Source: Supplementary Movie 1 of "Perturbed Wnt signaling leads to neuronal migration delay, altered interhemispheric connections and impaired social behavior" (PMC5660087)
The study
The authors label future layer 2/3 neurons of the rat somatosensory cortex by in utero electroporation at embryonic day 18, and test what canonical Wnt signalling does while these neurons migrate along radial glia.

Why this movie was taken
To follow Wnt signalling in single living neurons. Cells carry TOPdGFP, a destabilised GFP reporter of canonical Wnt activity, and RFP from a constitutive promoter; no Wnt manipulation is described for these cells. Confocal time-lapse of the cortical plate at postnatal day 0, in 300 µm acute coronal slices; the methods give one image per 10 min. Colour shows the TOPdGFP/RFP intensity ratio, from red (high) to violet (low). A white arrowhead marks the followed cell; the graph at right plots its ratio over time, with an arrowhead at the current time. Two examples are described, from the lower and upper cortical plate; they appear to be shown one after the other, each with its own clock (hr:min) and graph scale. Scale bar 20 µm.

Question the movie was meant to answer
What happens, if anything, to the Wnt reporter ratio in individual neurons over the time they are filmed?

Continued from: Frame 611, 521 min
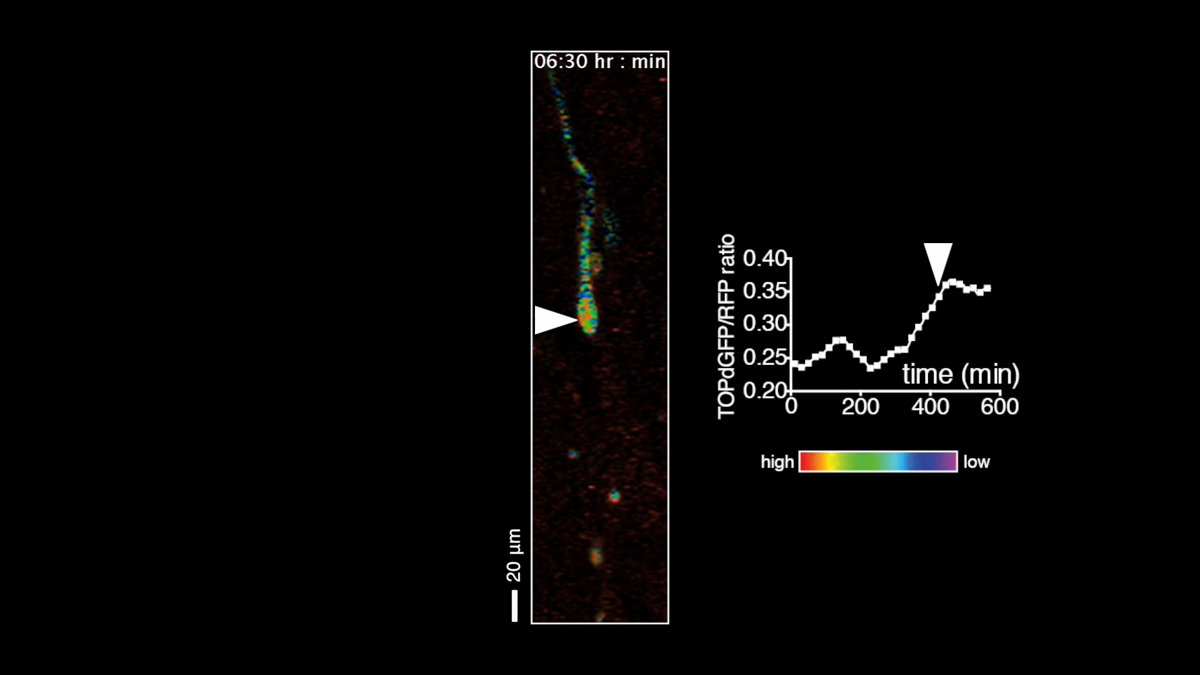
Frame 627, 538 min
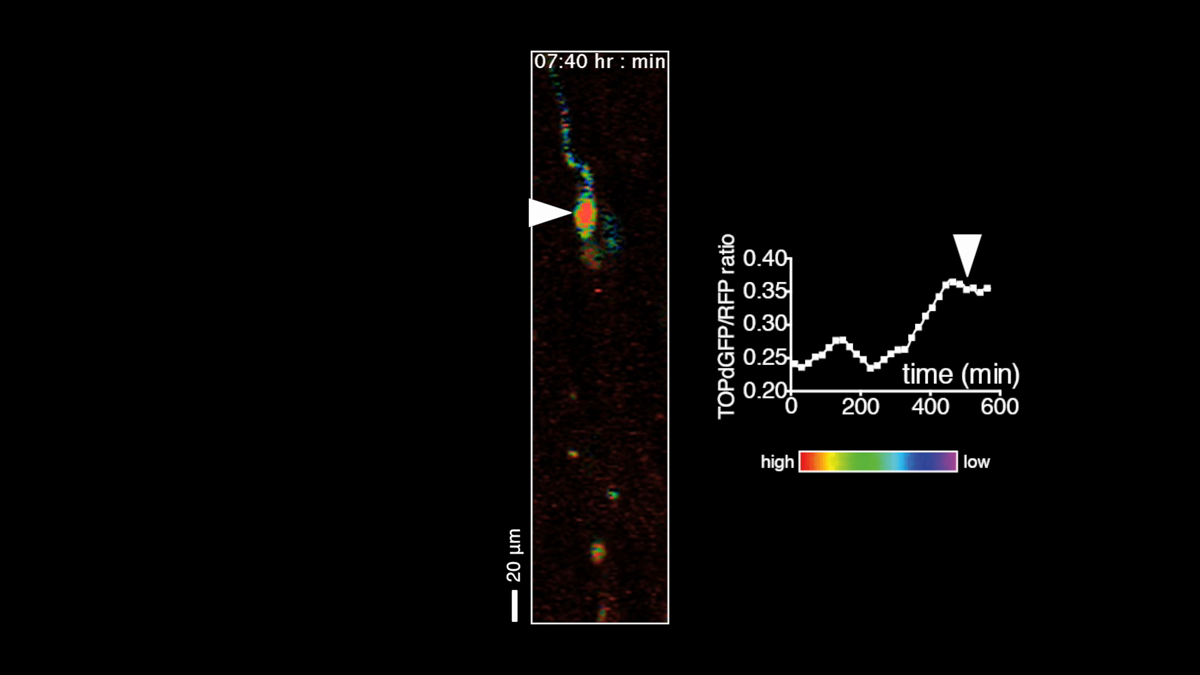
The upper cortical plate neuron makes its longest advance so far while its Wnt output climbs to its peak, so a rising TCF/LEF-driven output is compatible with fast migration here. Its soma travels about 65 µm: roughly 45 µm by 7:00, nearly 20 µm more by 7:30, then almost nothing. The cell body stretches into the leading process at 6:40-7:10, and its rear draws in by 7:30 to leave it compact. The bend ahead barely shifts, so the soma-to-bend distance falls from about 90 to 30 µm, as the soma fills an existing process.

By the clock, the plotted TOPdGFP/RFP ratio rises from 0.31 to about 0.365 at 7:40, its slope easing only near the end, so GFP synthesis outpaces degradation for most of the step. High ratio fills the soma only at 7:30-7:40, which agrees with the clock; the graph marker is already past the peak. Because the reporter lags, how the cell will move after the peak is as telling as how it moved before. The soma overtakes the neighbour's small high-ratio profile, but turns high mainly after passing it, so contamination remains unlikely.

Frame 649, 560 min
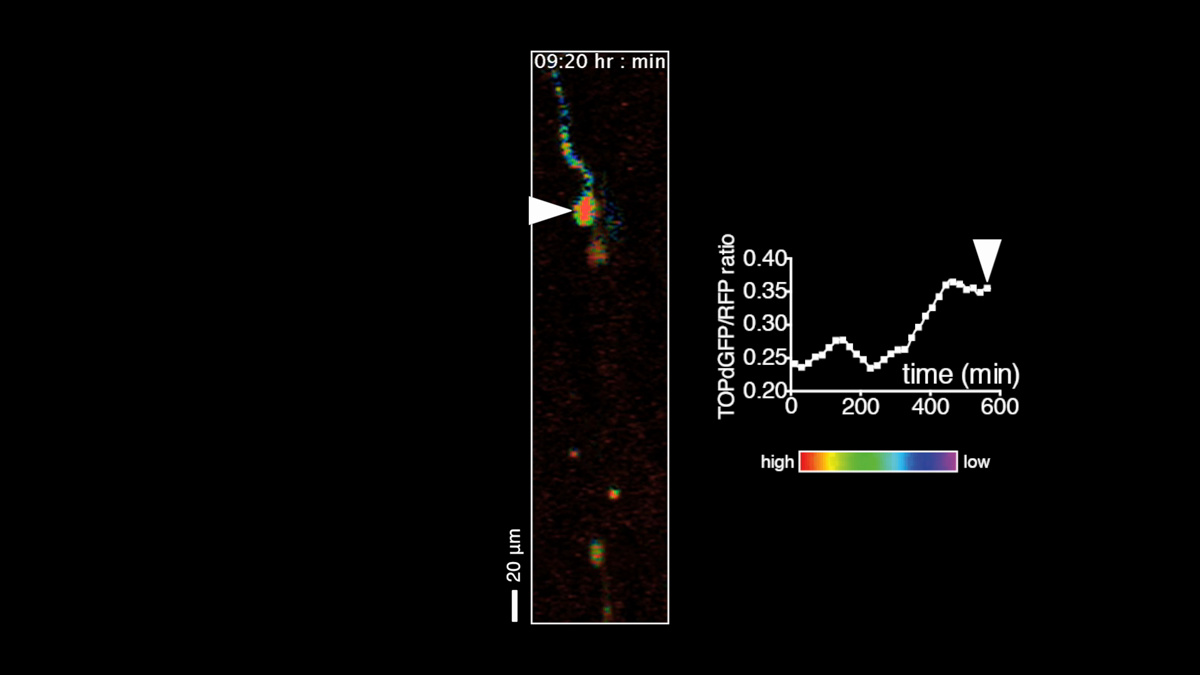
The upper cortical plate neuron holds its Wnt output high while its soma pauses for about 100 min, its longest near-stall so far. From 7:40 to 9:20 the soma centre shifts only 2-3 µm, while the rear rounds up by about 6 µm, leaving a compact cell body. The leading process still runs past its bend and out of view, with no new branching visible, so this could be a long rest between steps or the start of arrest.

The plotted TOPdGFP/RFP ratio eases from its 0.365 peak and stays near 0.35-0.355, about 1.5 times its start. With a short-lived GFP, that probably means TCF/LEF transcription continues. The neighbour's small profile stays behind the soma, separate from it.

The high output coincided with a large step but this stall follows the peak, so delayed slowing by Wnt signalling remains possible. Both neurons raised Wnt output while migrating, but without manipulating Wnt, these traces cannot show what the rise does.

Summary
Future layer 2/3 neurons climb the cortical plate by moving the soma stepwise into a long leading process, and both followed neurons raised canonical Wnt output as they did so. Destabilised TOPdGFP reports β-catenin/TCF-driven transcription with a delay, and constitutive RFP normalises it.

By each example's clock, the lower-plate neuron held a ratio near 0.1 until about 1:40. It then climbed unevenly to about 0.43 by 11:40 and stayed near there until 13:20. Its soma travelled roughly 230 µm, about 17 µm/h. Its leading tip grew with a brief retraction at 6:00-7:00, drew back about 20 µm by 8:20, then probably grew again after 8:40.

The upper-plate neuron began near 0.24, peaked near 0.28 at about 2:20, dipped to 0.235 near 3:50, rested at 0.26 until 5:30, then climbed to 0.365 by about 7:40. It made large steps throughout, the longest around 6:40-7:30, then nearly stalled from 7:40 to 9:20 with its ratio near 0.35.

Steps often began with forward bulging, followed by a delayed rear advance, consistent with rear contraction.

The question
The Wnt reporter ratio rises within individual neurons during radial migration, about fourfold in the lower-plate cell and 1.5-fold in the upper-plate cell, with plateaus and small reversals. The movie answers this clearly for these two cells, but only partly as a general rule.

The soma shifts from low ratio at 0:00 (0 min frame) to higher at 9:30 (183 min frame) in the first cell, and from mottled at 3:00 (473 min frame) to high at 9:20 (560 min frame) in the second. The traces supply the numbers. Reporter lag blurs onset times, absolute levels between cells are unsafe to compare, and without Wnt manipulation this movie leaves the rise's cause and function unknown.

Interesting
1. The upper-plate neuron stalled for about 100 min just after its reporter peaked. High Wnt output might slow or end migration after a delay, but a long pause is equally possible, and the study's companion movie argues against a simple brake: blocking canonical Wnt transcription with dnTCF4 slows locomotion there, from about 15 to 9 µm/h. Confidence in the stall is high, in the link low. Longer imaging of many cells, with timed β-catenin activation or inhibition, would test it.

2. Neighbouring neurons differed strongly in ratio, yet high- and low-ratio cells advanced along similar routes. Age, migration stage or ligand sensitivity could explain this, as could unequal plasmid dose. Confidence in the difference is high, in its cause low. Birthdating, a mutant-TCF-site reporter and local Wnt application would separate these.

3. The proximal leading process dilated before the rear drew in, in both cells, matching the dilation-then-nuclear-movement sequence known in locomoting cortical neurons (PMC5532600), while large steps fell at reporter highs and lows alike. Step timing probably depends on cytoskeletal mechanics rather than momentary TCF output. Confidence is moderate, because the reporter lags. Co-imaging nucleus, centrosome and myosin II, with acute myosin inhibition and a faster Wnt sensor, would test it.

